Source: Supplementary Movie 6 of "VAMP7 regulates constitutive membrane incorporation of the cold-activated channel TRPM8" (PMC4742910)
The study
The authors use TIRF microscopy, which lights only a thin layer next to the glass (penetration depth about 90 nm), together with functional and behavioural tests, to study how TRPM8 gets to the plasma membrane.

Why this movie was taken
It is a control for their two-colour co-localization analysis, in which tagged structures are followed over at least five consecutive frames. HEK293 cells co-express the same channel with two different tags: TRPM8-mCherry (red) and TRPM8-GFP (green); overlap appears yellow. No drug treatment is mentioned. Single merged panel, imaged at 25 °C. According to the methods, images were taken every 500 ms, with the 561-nm and 488-nm lasers used one after the other about 150 ms apart (red before green), so the two colours in a frame are not exactly simultaneous. No clock is printed; playback is 5 frames per s. Scale bar 5 µm.

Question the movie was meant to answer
When one protein carries two different tags, how do the red and green signals near the membrane relate to each other in position and over time?

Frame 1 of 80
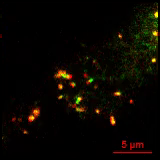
These HEK293 cells are building one channel, TRPM8, from two sets of copies, one fused to mCherry and one to GFP. TRPM8 is a cold-activated cation channel of four subunits, so a single channel can probably contain both tags. Like other membrane proteins, it is made in the ER and carried in vesicles to the plasma membrane, where the number of channels helps set the cold response. TIRF shows only what lies within about 90 nm of the membrane on the glass. Since the cell should sort both versions alike, the control asks whether the tags share the same carriers and travel together.

At the start, much of the bright TRPM8 near the membrane is packed into discrete puncta, about half a micrometre across as imaged, single or in clusters up to roughly 2 µm. Most carry both tags, as expected for shared cargo, but in unequal ratios: a few look almost purely mCherry, and some pairs have a GFP-rich end beside an mCherry-rich end. These could be neighbouring carriers, or one carrier that moved in the 150 ms between exposures. A dim, GFP-leaning haze at one side may be channel in plasma membrane or nearby ER. One frame cannot show which puncta move.

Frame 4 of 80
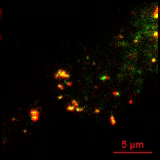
Over about 1.5 s, some TRPM8 carriers move while others stay held near the membrane. Most stationary puncta keep both tags together, consistent with shared cargo. In the lower central cluster, the tags are side by side at first, scattered just before this frame, and now largely coincide again. Such brief separation and realignment favours carriers moving between the two exposures over lasting sorting into separate vesicles.

The paired spot just right of centre jitters, then shifts about 1.6 µm away from the clusters in the last 0.5 s. If it is the same carrier, that is about 3 µm/s, too directed and fast for diffusion and probably motor transport along a microtubule. GFP lies between mCherry's previous and present positions, as it would on one carrier whose GFP was exposed first. That is opposite to the stated order, so GFP may be paired here with a later mCherry exposure. One stationary punctum stays almost purely mCherry, which timing cannot explain; its GFP may simply be too sparse to show. Acid quenching is unlikely, because both ends of TRPM8 face the cytosol (PMC8395166), so a tag on either end stays outside the vesicle lumen.

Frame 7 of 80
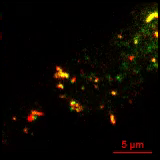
TRPM8 carriers at several paces now separate the effect of movement from that of cargo. A bright elongated compartment creeps in from the edge of the field, its tip advancing roughly 1 µm in 1.5 s, with both tags coinciding along its length. At that speed it moves only about 0.1 µm between exposures, so the tags overlap as shared cargo should. It is probably a tubular carrier or stretched endosome. The nearly still pair to the right of the lower central cluster also realigns into one two-tag spot.

The fast pair doubles back in the next frame: mCherry lies about 1.4 µm nearer the clusters with GFP between its old and new positions, and 0.5 s later a dimmer spot there carries both tags. If it is the same carrier, it reversed, as cargo with opposing microtubule motors can, and GFP again seems to have been exposed first. The lower-left cluster changes shape, putting out an mCherry-rich arm beside a GFP patch, probably membranes shifting between exposures.

The nearly pure mCherry punctum dims in place, as does a two-tag punctum between the clusters. Without a spreading flash, retreat from the TIRF layer seems likelier than fusion.

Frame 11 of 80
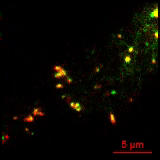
TRPM8 carriers that look like one-tag carriers for a frame prove to hold both tags once followed. Near the hazy part of the cell, an mCherry punctum brightens, then gains strong GFP within 0.5 s and stays a bright two-tag spot. A carrier that was still arriving between a GFP exposure and a later mCherry one would look like this. Approach to the glass can add little: penetration depth scales with wavelength (PMC4285862), so doubling a carrier's mCherry should shift the tag ratio by only about a tenth, whereas here it roughly triples. The spot stays compact, which argues against fusion.

Just above it, a two-tag carrier travels about 1.2 µm, looks mostly mCherry on the way, and shows both tags where it stops. Another moves steadily out from mid-cell at about 1 µm/s, motor-like, with mCherry leading, again as expected if GFP is exposed first.

The elongated compartment pulls back toward the field edge, its GFP still marking where the tip had been. A previously stationary two-tag punctum now shows almost only GFP, with faint mCherry about 0.7 µm away, so it may be a departing carrier caught first in GFP.

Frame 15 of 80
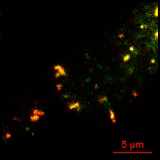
TRPM8's two tags keep separating and rejoining within a second or two, as expected if shared membranes are being pulled about rather than copies sorted apart. The small compartment below the upper central cluster stretches into GFP-rich and mCherry-rich ends about half a micrometre apart, then draws back into one spot by 1.5 s. The lower central cluster tightens into a rod carrying both tags. In the hazy region, a punctum appears with both tags together and stays, suggesting one mixed carrier reached the TIRF layer.

A dim carrier crosses between the clusters: an mCherry streak has faint GFP behind it, and 0.5 s later both are farther along the same path, GFP still about 1 µm behind. The almost pure GFP punctum disappears within 0.5 s, so it was probably a carrier that had already left when mCherry was imaged, not a lasting one-tag carrier.

Part of the lower-left cluster shifts about 0.6 µm toward its neighbour, its GFP briefly lagging behind. This too is opposite to the stated exposure order and fits GFP paired with a later mCherry exposure.

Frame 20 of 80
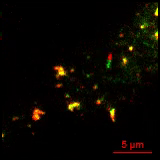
A fast TRPM8 carrier now crosses mid-cell, showing that transport itself can pull the tags apart. An mCherry streak appears first; 0.5 s later mCherry lies about 2.2 µm farther along, with a similar GFP streak about 1 µm behind it. If this is one carrier, it covers more than 4 µm/s, a speed that suggests microtubule motors. GFP then lies near the midpoint between mCherry's old and new positions, so GFP was probably exposed about 0.2 s before the mCherry it is merged with.

Between the lower central cluster and the rod at the cell's lower margin, a faded spot returns nearly pure mCherry, then gains GFP over about 1 s without moving. That is too slow for exposure timing and too large a change for depth; a second vesicle joining it is possible, and faint GFP may not show in the merged image. Another two-tag punctum appears beside the upper cluster and stays. The mCherry-rich punctum at the cell's lower margin dims and vanishes without a spreading flash, probably by retreating. The large clusters stay tethered with both tags together.

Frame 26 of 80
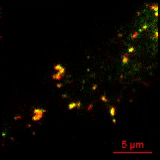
The fast TRPM8 carrier now brings its tags back together: within 0.5 s of the streak, a dim two-tag spot sits about 0.3 µm beyond the mCherry position, and it fades a frame later. If it is the same carrier, it ran straight on and slowed sharply, and the tags met because there was little movement left to separate them. A second, mCherry-rich carrier appears beneath the still pair by the hazy region and moves about 1 µm in 0.5 s, again with mCherry leading. GFP exposed shortly before mCherry would explain both.

The rod-like compartment at the cell's lower margin draws out an mCherry-rich tip, which ends as a separate small spot showing both tags. This could be a fragment pinching off a tubule or a neighbouring vesicle coming clear. The upper cluster opens into a hook, its tags still largely together, probably a bending tubule or rearranging vesicles. Neither change shows the spreading signal expected if channels entered the plasma membrane.

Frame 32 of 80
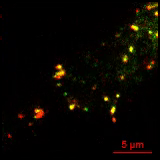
A single motor-driven TRPM8 carrier now gives a clear test of why mCherry leads. Near the rod at the cell's lower margin, mCherry moves about 1 µm in 0.5 s; GFP lies midway between its old and new positions, then both tags meet as it stops and settles into a compact spot. This is what one mixed carrier would show if its GFP were exposed about a quarter of a second before its mCherry.

Slower carriers change their tag ratio too. In the hazy region, the elongated mCherry-rich carrier gains strong GFP within 1 s while slowing to a creep, so timing can explain the start, but depth alone would change the ratio far less. At the hazy region's lower edge, a carrier appears as mCherry, shows both tags within about 1.5 s, then resolves into two mCherry-rich spots. The lower-left cluster's GFP share, which had risen, falls back to about its starting level, so bleaching is not needed to explain the drop.

One GFP-rich punctum spreads for a single frame, but mCherry does not and a compact spot returns, so this is weak evidence for fusion.

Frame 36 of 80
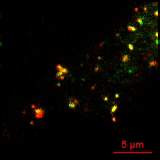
A TRPM8 carrier that was clearly mixed while stationary now leaves its place, and only in transit do its tags split. At the lower edge of the hazy region, a punctum keeps both tags together for most of 1.5 s, though their ratio flickers. Its mCherry then moves off about 0.6 µm while GFP still marks the old position. In the next 0.5 s mCherry advances another 1.6 µm, probably motor-driven, and GFP lies roughly between mCherry's last two positions. One carrier imaged in GFP slightly before mCherry would explain this.

Arrival works in reverse: near the top of the hazy region, an mCherry streak moves about 1.3 µm with GFP trailing, then slows and becomes a compact two-tag spot. The slow elongated carrier beside it keeps an mCherry-rich end. It creeps too slowly for timing to matter, and one end lying deeper would change the ratio little, so membranes with unequal tag content are likelier.

The elongated compartment at the field edge breaks into separate spots, by fission or because its middle lifts away. The lower-left cluster briefly regains GFP, so bleaching alone cannot explain its earlier loss.

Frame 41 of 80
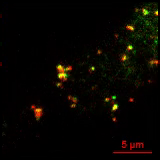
TRPM8 carriers show that tag balance can change without much transport. In mid-cell, a small two-tag carrier stretches, then a nearly pure mCherry punctum appears about 0.7 µm away, with a fainter one beside it, perhaps fission or separate carriers. The brighter punctum gains GFP within 0.5 s, creeps about 0.4 µm over the next second and ends GFP-rich. A GFP exposure before arrival explains the late GFP at first, but not the fading mCherry; bleaching or a local rearrangement is possible.

At the cell's lower margin, a newly arrived punctum turns almost purely mCherry and stays put for 2 s, so motion cannot explain it. Nearby, the spot above the rod becomes nearly pure GFP, with mCherry now between it and its partner, as if its membrane moved off after GFP was imaged.

The upper cluster extends an mCherry-rich arm but still holds both tags. The carrier I described as slowing in the hazy region turns GFP-rich and disappears, so its stop was brief; it too probably left just after its GFP exposure, and no clear spreading flash marks fusion.

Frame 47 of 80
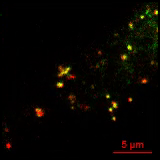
Several TRPM8 carriers that looked mCherry-rich now reveal GFP while almost stationary, so their earlier appearance does not prove one-tag cargo. The nearly pure mCherry punctum at the cell's lower margin holds that state for about 4 s, then gains GFP gradually as its mCherry also brightens. A new spot beside the rod goes from mCherry-rich to two-tag within 1 s, and the spot below the upper cluster brightens in both tags. Transport is small here, so timing explains little, and approach to the glass should shift the ratio only slightly. Added membrane from a neighbouring carrier could do it, or faint GFP may have been lost in the dark end of the merged image.

The GFP-only spot near the rod vanishes within 0.5 s while its neighbour shows both tags, so that separation did not last.

The mid-cell carrier briefly shows both tags again, which argues against bleaching of its mCherry, then splits, turns GFP-rich and disappears. A faint haze appears nearby, but without a bright spreading flash fusion remains unproven. At the lower edge of the hazy region, an mCherry-rich carrier brightens while creeping about 0.5 µm, with little GFP so far.

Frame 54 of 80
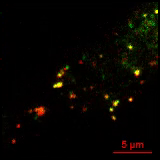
A mixed TRPM8 carrier now goes from rest to rapid transport and back. At the lower edge of the hazy region, an mCherry-rich spot gains GFP within 0.5 s and rests as a two-tag oval. Its mCherry then shifts inward with GFP behind, and 0.5 s later both tags lie together about 1 µm farther on. That is about 2 µm/s, probably motor-driven, and again fits GFP being imaged before mCherry. A faint mCherry-rich spot stays near the old site, either a fragment or a neighbouring vesicle.

Above it, a bright two-tag punctum is lost within 0.5 s, leaving a dim GFP patch with little mCherry. Its mCherry falls about fivefold without any rise around it, so this looks like a departure or retreat caught first in GFP, not channel spreading into the plasma membrane.

The upper cluster loses its arms and almost half its signal in both tags, while the spot below it gains about half as much again and stretches into two lobes, so membrane may be passing between them. Two mCherry-rich carriers at the cell's far lower-left edge move inward, one about 0.6 µm with weak GFP in it, the other about 1.7 µm with little GFP.

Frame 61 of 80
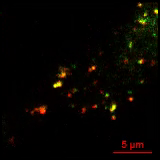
A TRPM8 carrier that looked mCherry-rich at the cell's far lower-left edge now gives better evidence of shared cargo. The more distal one again shows weak GFP for about a second, then dims to a diffuse, mostly mCherry patch. Its total mCherry falls about fourfold within 1.5 s, which favours retreat or break-up over channels spreading in the plasma membrane. Its neighbour vanishes without revealing clear GFP.

In the upper hazy region, one compartment brightens in mCherry a frame before GFP, as an arriving mixed carrier would if GFP was exposed first; an elongated one beside it brightens in both tags almost together. The lower-left cluster's GFP share rises for about 2 s and falls again, so bleaching alone cannot set it.

The two-tag oval at the hazy region's lower edge moves about 1.3 µm, its mCherry leading before the tags draw closer. Beside the rod, an mCherry spot appears first, with GFP then lagging between its old and new positions, again fitting GFP imaged before mCherry. The rod's two compartments draw into one elongated two-tag body, by membrane joining or close clustering.

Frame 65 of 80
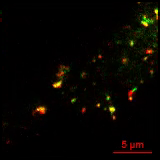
A fast TRPM8 carrier now moves far enough for the offset between its tags to be timed. It enters along the lower edge of the hazy region, past a faint resident spot, and heads for a stationary two-tag punctum. In 0.5 s mCherry advances about 1.5 µm, roughly 3 µm/s and probably motor-driven, with GFP 0.7–0.9 µm behind on the same line. If they share one carrier, GFP was exposed about 0.2–0.3 s before the mCherry it is merged with. The sign is clearly opposite to the stated order, though the size fits neither a 150 ms nor a 350 ms gap exactly. Whether the carrier docks is not yet clear.

The mid-cell pair leaves similarly: GFP marks its old site while mCherry fades there and reappears about 1 µm away, where both tags then show dimly.

The rod rounds up with both tags together, and the lower-left cluster regains GFP as it tightens, again arguing against bleaching alone. In the upper hazy region, GFP branches out from a two-tag compartment without matching mCherry, so moving tubules seem likelier than fusion.

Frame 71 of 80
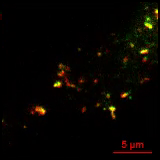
The fast TRPM8 carrier from the lower edge of the hazy region stops, and once it does, its separated tags come together. It slips past the stationary punctum, and within about 1 s its GFP catches up with its mCherry, making an elongated two-tag body about 0.9 µm beyond. The two stay distinct for about 2 s, so it is probably held beside its neighbour without joining it; no spreading signal suggests fusion with the plasma membrane. The neighbour then loses its mCherry in a single frame while weak GFP marks its place, probably a departure imaged in GFP first, though its destination is unclear.

A small compartment where the lower central cluster used to lie may leave the same way: GFP alone marks it as a faint, mostly mCherry strand shows between it and the upper cluster, and 0.5 s later it is gone and the strand is brighter. That could be the moving carrier or a new tubule. The bright two-lobed body below the upper cluster stays put.

In the hazy region, an elongated mCherry-rich compartment gains GFP over 3 s while creeping about 0.5 µm; its mCherry barely changes, so depth or timing cannot account for most of it. The GFP branches above it vanish within 0.5 s, favouring mobile membrane.

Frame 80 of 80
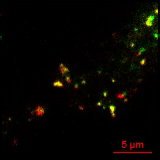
TRPM8 carriers end as they began, with their tags together at rest and apart when they move. Near the lower edge of the hazy region, a mostly mCherry carrier runs about 1 µm in 0.5 s toward the resident two-tag oval, probably by motor; only faint GFP is left behind, near where mCherry was one frame earlier. A second later no separate carrier remains and the oval gains a GFP-rich end, so it has either reached the oval or left the TIRF layer. In the last frame the oval's mCherry shifts inward about 0.8 µm while GFP stays behind, again fitting GFP imaged first.

In the hazy region, the lower punctum gains GFP, then stays two-tag for over 3 s. Beside the upper cluster, the curved strand shortens into a compact two-tag spot, so it was probably a stretched tubule.

Overall, the movie supports shared carriers. The delay between exposures explains most splits during movement; slow changes in ratio and stable differences between compartments remain unexplained. No clear fusion was seen.

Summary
HEK293 cells carry TRPM8, probably as tetramers that can contain both tags, in vesicles and tubules beneath the plasma membrane. At 0 s, most of these compartments already hold TRPM8-mCherry and TRPM8-GFP together, in unequal ratios. Over about 39.5 s, the larger clusters stay near their places but change shape, and the rod at the cell's lower margin breaks up and re-forms. Smaller carriers pause, reverse and run at roughly 1–4 µm/s, probably on microtubule motors, as endosomes do (PMC9845747). Their tags separate during fast runs (about 9.5, 14, 17 and 32 s) and rejoin when they stop, as in the carrier that halts by about 33.5 s. Some arriving carriers show mCherry one frame before GFP, as exposure timing predicts. Others gain GFP over 1–4 s while nearly still, which neither timing nor the small difference in light depth explains. Puncta that dim, including the one lost at 26.5 s, do not spread, and no clear fusion flash is seen, so this movie does not establish channel delivery to the surface.

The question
Mostly yes: the two tags share compartments and move together. Across the movie about 77% of mCherry puncta have a GFP punctum within 0.4 µm, against about 7% expected by chance; the share is 86% for puncta that stay put and 63% for moving or brief ones. In the study's TRPM4-GFP movie the overlap is only about 12%, near chance, so the match here is not just crowding. Carriers followed through frames 28–30, 48–54 and 64–68 separate in transit and realign at rest. GFP trails mCherry by about 0.2 s over the whole field, and does so in the LAMP1-GFP movie as well, so the lag comes from imaging, with GFP exposed before the mCherry it is merged with, opposite to the stated order. Overlap in single frames therefore underestimates sharing, which is a reason to follow structures over several frames. Stable ratio differences remain, and a few mCherry-rich carriers never reveal clear GFP; dim carriers look more mCherry-rich, so some faint GFP may be hidden in the display.

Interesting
First, the lower-left cluster is mCherry-rich throughout: its GFP/mCherry ratio stays at about 0.3–0.5, against 0.7–0.9 elsewhere, and fluctuates without a steady fall. Bleaching and depth fit poorly. Acid should not quench tags on the cytosolic ends of TRPM8 (PMC8395166), unless channels have been taken into internal vesicles of a degradative compartment, where mCherry outlasts GFP. Confidence is moderate in the difference, low in its cause; swapping the tags, bafilomycin and LAMP1 or Rab markers would test it.

Second, carriers alternate between pauses and fast directed runs, and one stops about 0.9 µm beyond a stationary punctum. Motors probably drive the runs, and tethers may hold resting carriers. I am fairly confident about the motion, less so about its cause; nocodazole, kinesin or dynein inhibition and simultaneous two-camera imaging would test it.

Third, the compartment below the upper cluster grows from a small spot in frame 36 to a bright two-lobed body in frame 54 and is still there in frame 80. Over frames 42–57 it gains both tags while the upper cluster loses more than half of both. Membrane may be passing from one to the other, or one may sink as the other settles. Confidence is low; photoactivating the upper cluster and varying TIRF depth would separate these.

